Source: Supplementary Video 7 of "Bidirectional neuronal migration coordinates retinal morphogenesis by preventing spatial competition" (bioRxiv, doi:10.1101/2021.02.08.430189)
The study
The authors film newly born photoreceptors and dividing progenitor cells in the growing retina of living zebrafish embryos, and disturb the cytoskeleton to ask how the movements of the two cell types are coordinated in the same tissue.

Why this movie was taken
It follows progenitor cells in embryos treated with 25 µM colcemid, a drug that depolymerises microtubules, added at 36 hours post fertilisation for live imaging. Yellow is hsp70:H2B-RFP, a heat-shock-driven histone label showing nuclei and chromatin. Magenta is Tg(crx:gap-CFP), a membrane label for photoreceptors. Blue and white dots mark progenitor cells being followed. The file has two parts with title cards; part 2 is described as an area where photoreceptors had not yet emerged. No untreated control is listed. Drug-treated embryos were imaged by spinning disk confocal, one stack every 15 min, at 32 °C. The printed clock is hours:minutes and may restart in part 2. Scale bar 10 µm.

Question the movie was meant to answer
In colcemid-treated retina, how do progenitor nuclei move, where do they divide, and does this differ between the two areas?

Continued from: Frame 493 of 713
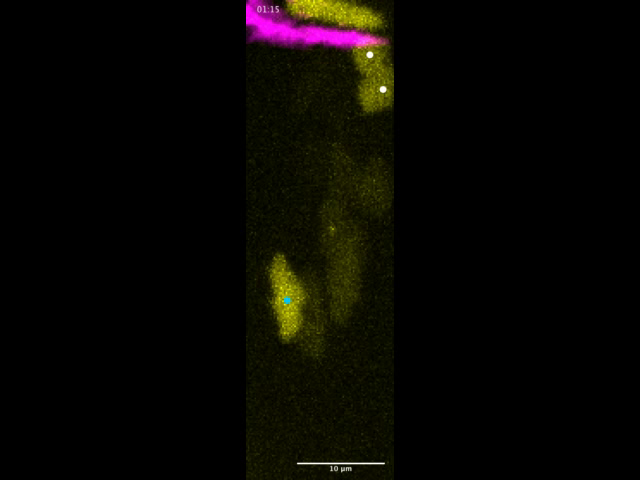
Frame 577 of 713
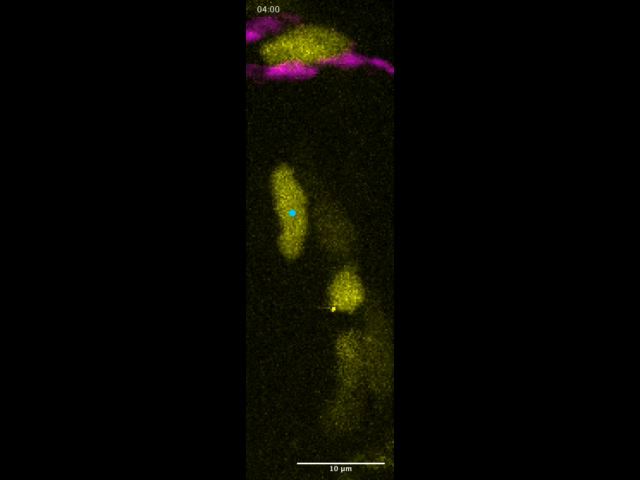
The pair at the apical surface proves to be two daughter nuclei, which separate completely and travel back into the epithelium. By 01:45 they are two smooth, rounded nuclei with even H2B-RFP, about 6-7 µm apart, each carrying roughly half the parent nucleus's signal, which makes my alternative of a lobed nucleus after slippage unlikely. This progenitor therefore divided at the surface, so colcemid's spindle block was incomplete or slow here, unlike the prolonged condensation in part 1. In other work, a similar dose needed 2-3 hours to abolish microtubule growth in this retina (PMC2791877).

The daughters sink in order, by 6-8 µm between 01:30 and 02:45, then by roughly 12-14 µm in the next 45 minutes. By 04:00 the more apical one lies roughly 27 µm below its starting depth, of which the boundary's own shift explains only about 2 µm; the other is probably the dimmer nucleus beneath it. Basal return in this retina is thought to depend on crowding near the apical surface rather than on a directed motor (PMC7538155).

The second progenitor meanwhile climbs about 11 µm from 02:15, passing the descending daughters, so tissue drift cannot explain either movement. Local exchange of places or an early G2 ascent could drive it. Its H2B-RFP is still even and it is elongated again, its tip about 10 µm below the boundary with no photoreceptor outlines in between.

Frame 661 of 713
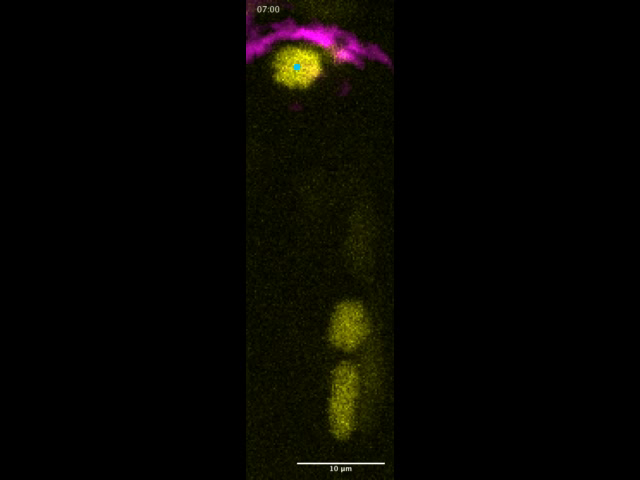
The second progenitor makes a decisive G2-like ascent, rounds up at the apical surface and, unlike the cells in part 1, stays there. It rises about 12 µm by 04:30, while the more apical daughter below sinks about 5 µm, so drift cannot explain the run. It gains about 2-3 µm more by 05:00, as its tapered nucleus becomes a ball 5-6 µm wide, pressed under the pigment epithelium.

It remains rounded for about two hours without separating chromosomes. Its bright H2B-RFP and slightly angular outline suggest colcemid arrest, though individual condensed chromosomes are not resolved. The earlier division here may therefore have preceded full drug action.

Holding the surface this long makes a general loss of apical anchorage less likely and photoreceptor crowding more likely in part 1. Only faint crx:gap-CFP specks appear beneath this cell. The two probable daughters stay basal, end to end, with even H2B-RFP, as in interphase.

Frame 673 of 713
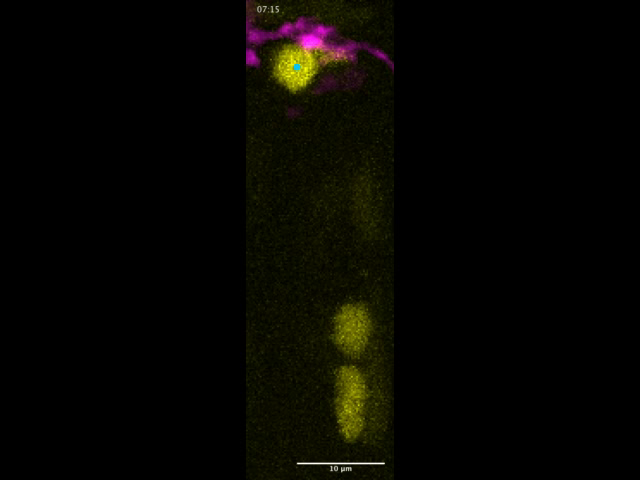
The second progenitor still holds its place at the apical surface without dividing, about 2 h 15 min after rounding up, which strengthens the likely colcemid arrest. Its H2B-RFP remains one bright, compact mass about 5 µm wide, pressed under the pigment epithelium. It tapers slightly toward the basal side, but no chromosomes separate, and condensation is still not clearly resolved.

A faint crx:gap-CFP patch, roughly 5 µm across, now lies beside this cell and just below the surface, where only specks were seen before. It could be a newborn photoreceptor beginning to express the reporter, so this area may not stay photoreceptor-free. The overlying sheet changes shape in the same step, however, so a shifted plane could also have revealed it. One weak patch has not displaced the cell, which is compatible with denser crowding being needed.

The two probable daughters move less than 1 µm and remain basal with even H2B-RFP. A dim nucleus above them appears about 3 µm higher, probably interphase jostling.

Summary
In this pseudostratified retina, progenitor nuclei are jostled at varying depths in interphase, then rise apically to divide; other work attributes the rise mainly to actomyosin (PMC2791877). In part 1, two colcemid-treated progenitors drifted back and forth until about 07:30, while crx:gap-CFP came to outline photoreceptors filling the apical zone, clearly by 05:30. Both nuclei surged 8-10 µm by 07:45 and condensed their chromatin by 08:15, one near the surface and one with its centre about 12 µm below it. The deeper cell kept climbing and nearly reached the surface by 08:45. Both then lost ground and were still undivided at 10:45, their tops about 3-4 and 8 µm below the boundary.

In part 2, without evident photoreceptors, one progenitor rose about 18 µm in the first 45 minutes, divided at the surface, and its daughters moved basally by 04:00. A second rounded up apically by 05:00 and stayed there, undivided, through 07:15. Microtubule loss probably caused the arrests.

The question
The movie answers partly. Nuclei in both areas wander in interphase and make rapid apical runs (frames 273 and 493), so colcemid did not prevent these. Mitotic position differs. Among photoreceptors, one cell enters mitosis subapically (frame 287) but then climbs (frame 303), and both end below the surface (frames 325-399). Without evident photoreceptors, one cell divides apically (frames 493-577) and another holds the surface (frames 661-673). This fits crowding by photoreceptors trapped at the apical side, and other work found that colcemid-arrested progenitors in this retina stay at the apical side (PMC2791877). However, no division completes in part 1, only two progenitors are followed per area, and there is no untreated control. Tissue age, drug exposure and imaging plane could also contribute.

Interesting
1. The two part 1 progenitors swap order during mitosis: the first to condense ends deeper, while the later one passes it (frames 287-399). Mitotic cells may compete for apical space. The swap is clear, its cause is not. Labelling membranes and myosin, or ablating one cell, would test this.

2. The same pair surges and enters mitosis within about 15 minutes of each other (frames 273-287). They could be sisters with matched cell cycles, or neighbours coupled mechanically. I am moderately confident of the synchrony, but kinship is a guess. Tracing lineage from the previous division alongside a cell-cycle reporter would separate these.

3. One part 2 progenitor divides despite colcemid, and another later appears arrested (frames 577-673). The drug may act gradually, leaving enough microtubules for early divisions and perhaps for early nuclear runs; a similar dose took 2-3 hours to abolish microtubule growth in other work (PMC2791877). The division is fairly certain, since each daughter carries about half the parent's H2B-RFP; incomplete drug action is only probable. Imaging a microtubule reporter with H2B-RFP from the time of drug addition would test it.

